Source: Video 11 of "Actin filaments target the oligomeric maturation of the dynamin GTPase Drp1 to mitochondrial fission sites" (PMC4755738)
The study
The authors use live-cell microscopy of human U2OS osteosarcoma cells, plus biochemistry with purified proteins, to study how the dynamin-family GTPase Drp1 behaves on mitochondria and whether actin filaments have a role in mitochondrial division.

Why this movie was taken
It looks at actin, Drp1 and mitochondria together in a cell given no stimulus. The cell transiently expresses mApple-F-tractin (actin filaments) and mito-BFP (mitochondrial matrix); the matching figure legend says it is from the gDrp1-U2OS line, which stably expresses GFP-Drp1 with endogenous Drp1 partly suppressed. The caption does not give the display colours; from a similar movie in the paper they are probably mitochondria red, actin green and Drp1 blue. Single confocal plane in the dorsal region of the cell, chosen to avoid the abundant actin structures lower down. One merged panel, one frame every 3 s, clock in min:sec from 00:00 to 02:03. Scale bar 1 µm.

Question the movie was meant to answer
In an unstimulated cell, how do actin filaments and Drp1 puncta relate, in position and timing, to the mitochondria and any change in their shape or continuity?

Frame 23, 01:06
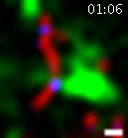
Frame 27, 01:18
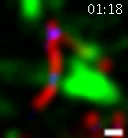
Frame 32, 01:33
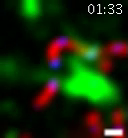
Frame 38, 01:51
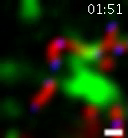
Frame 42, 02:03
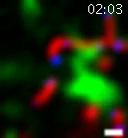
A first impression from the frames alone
A Drp1 focus without matrix may leave the F-actin mass, cross the gap and reload the cut end. At 01:45 Drp1 signal overlaps the F-actin edge facing the cut. At 01:48 a faint Drp1 focus lies in the gap, off any matrix, while the upper daughter's cap is nearly absent. At 01:51 the cap is bright again. Each position is roughly half a micron closer to the cap, so the three could be one particle. If so, this end regains Drp1 from an off-mitochondrial oligomer on actin or ER rather than only from cytosolic subunits, and after scission rather than before. Other work reports Drp1 binding actin filaments directly and Drp1 oligomers on ER that can transfer to mitochondria. That it is one particle is inference: the signals are faint and 3 s apart. Detachment of the cap into the gap at 01:48 followed by return is the main alternative.

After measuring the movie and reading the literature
Faint Drp1 signal beside a freshly cut mitochondrion
In one division event, a faint streak of the division protein Drp1 appears in the gap, but it touches the lower half and holds about a quarter of the signal the upper end then gains, so the movie does not show a particle leaving the actin and reloading that end.

The tests that would settle this cannot be run here: following one particle needs faster imaging or photoconversion, and naming the gap signal needs outer-membrane and ER markers. What follows is one event in one cell.

Background from the paper: about half of all Drp1 clusters in these cells lie off mitochondria, and Drp1 stays on one or both ends after a cut. The claim is that one cluster left the actin, crossed the gap and reloaded the upper daughter's end.

Seen: a matrix-free Drp1 focus at the actin edge at 01:42-01:45; signal in the gap at 01:48, highest of 11 frames after the cut; an upper cap that dims to 3262 and returns to 9571 at 01:51.

These do not add up to one particle. The gap signal is a streak that joins the lower daughter's cap at 7 of 7 thresholds and the upper cap at 0 of 7. It holds 1508-1641 units and the edge focus 2993, whereas the upper cap gains 6309. By 01:54 the cap has fallen again to 5517. Of ten gains of at least 4000 units, nine others had no detected free focus within about 2 µm. The other bright edge focus, at 00:57, was not followed by a jump at the nearby fission site. In both scissions resolved elsewhere (Videos 2 and 7), caps brightened with no gap focus seen, but those movies lack actin.

Several measurements favour the claim. Doublings are uncommon, 7 of 158 steps. The cap's step at 01:51 is its largest of ten. The edge focus is the second brightest of 40 off-matrix foci. The timing match is therefore real. My detector misses streaks merged with a cap; blur can make separate objects touch; and display scaling makes the signal budget rough.

I infer, at about 80%, three coincident events: a passing cluster, a streak at the lower tip, and cap fluctuation, perhaps with a small focus change, since total Drp1 signal also dips at 01:48. The cause of each is untested. The streak may be Drp1 on a matrix-free tail where a Drp1-rich bridge lay at 01:30.

The wider idea is in the source paper, which reports clusters apparently moving from cytosol to mitochondria, possibly from a cytoskeletal structure, and proposes actin as a reservoir. Its panel for this movie stops at 96 s. Only reloading after scission would be new, and this movie does not support it.

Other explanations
A. One particle, actin edge to gap to UPPER cap (the claim), about 7%. For: order, timing, rare bright focus; steps of 0.86 and 0.67 µm per 3 s are feasible. Against: streak joined to the other daughter (7 of 7 thresholds), signal deficit, comparable gains with no detected carrier in 9 of 10.
B. Upper cap detaches into the gap and returns, about 4%. For: cap drops 6913 to 3262. Against: streak holds under half the lost signal and has no link to the upper end.
C. Edge focus reaches the LOWER daughter through the streak, about 9%. For: the streak extends from the lower cap toward the actin; lower cap +1140. Against: that gain is small beside other lower-cap steps (5340 to 8357, frames 40-41).
D. Streak identity (compatible with the best reading): Drp1 on a matrix-free outer-membrane tail of the lower daughter, or on ER or actin touching it, about 50%. For: continuity, red at most 17, Drp1-rich bridge here in frame 31. Against: no marker; one frame only.
E. Focus shift or acquisition change lowers signal at 37: possible contribution. Mean blue 5.77, 4.73, 6.02 in frames 36-38; upper matrix end stays at y=63, which does not exclude an axial shift.
F. Codec or colour-subsampling artefact: unlikely for the streak (about four times the median); possible for weak speckle over saturated green.

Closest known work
Nearest, opened: PMC4755738 (source). Same: off-mitochondrial puncta joining mitochondria, persistence at cut ends, and the actin-reservoir proposal. Left as new: only that such transfer would reload an end AFTER scission, which this movie does not establish.
PMC5970238 (opened, passages): about half of GFP-Drp1 is cytosolic, mostly tetrameric; no post-fission tracking in the passages read.
PMC7479153 (opened, passages): GFP tag makes Drp1 puncta slow to disassemble; a caution for end-cap behaviour.
PMC12384166 (search abstract only): actin-anchored oligomeric DRP1 at SR-mitochondria contacts in heart.
Drp1 oligomerization on ER is recalled only; not returned by search, and a guessed id was not in the open collection.

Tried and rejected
Gap signal as noise: rejected, highest of 11 frames. Streak linked to upper cap: 0 of 7 thresholds. Cap gains generally coincide with free foci: not seen in 9 of 10 (detector misses streaks merged with caps). Repeated or spliced frames: none at 36-38. A gap measure with narrower cap exclusion was dropped because bright caps spilled into it; even there frame 37 was highest of 11 (1955). My first wording that such jumps are 'ordinary' was withdrawn: doublings are 7 of 158 steps. No formal chance probability: single event, compressed video.

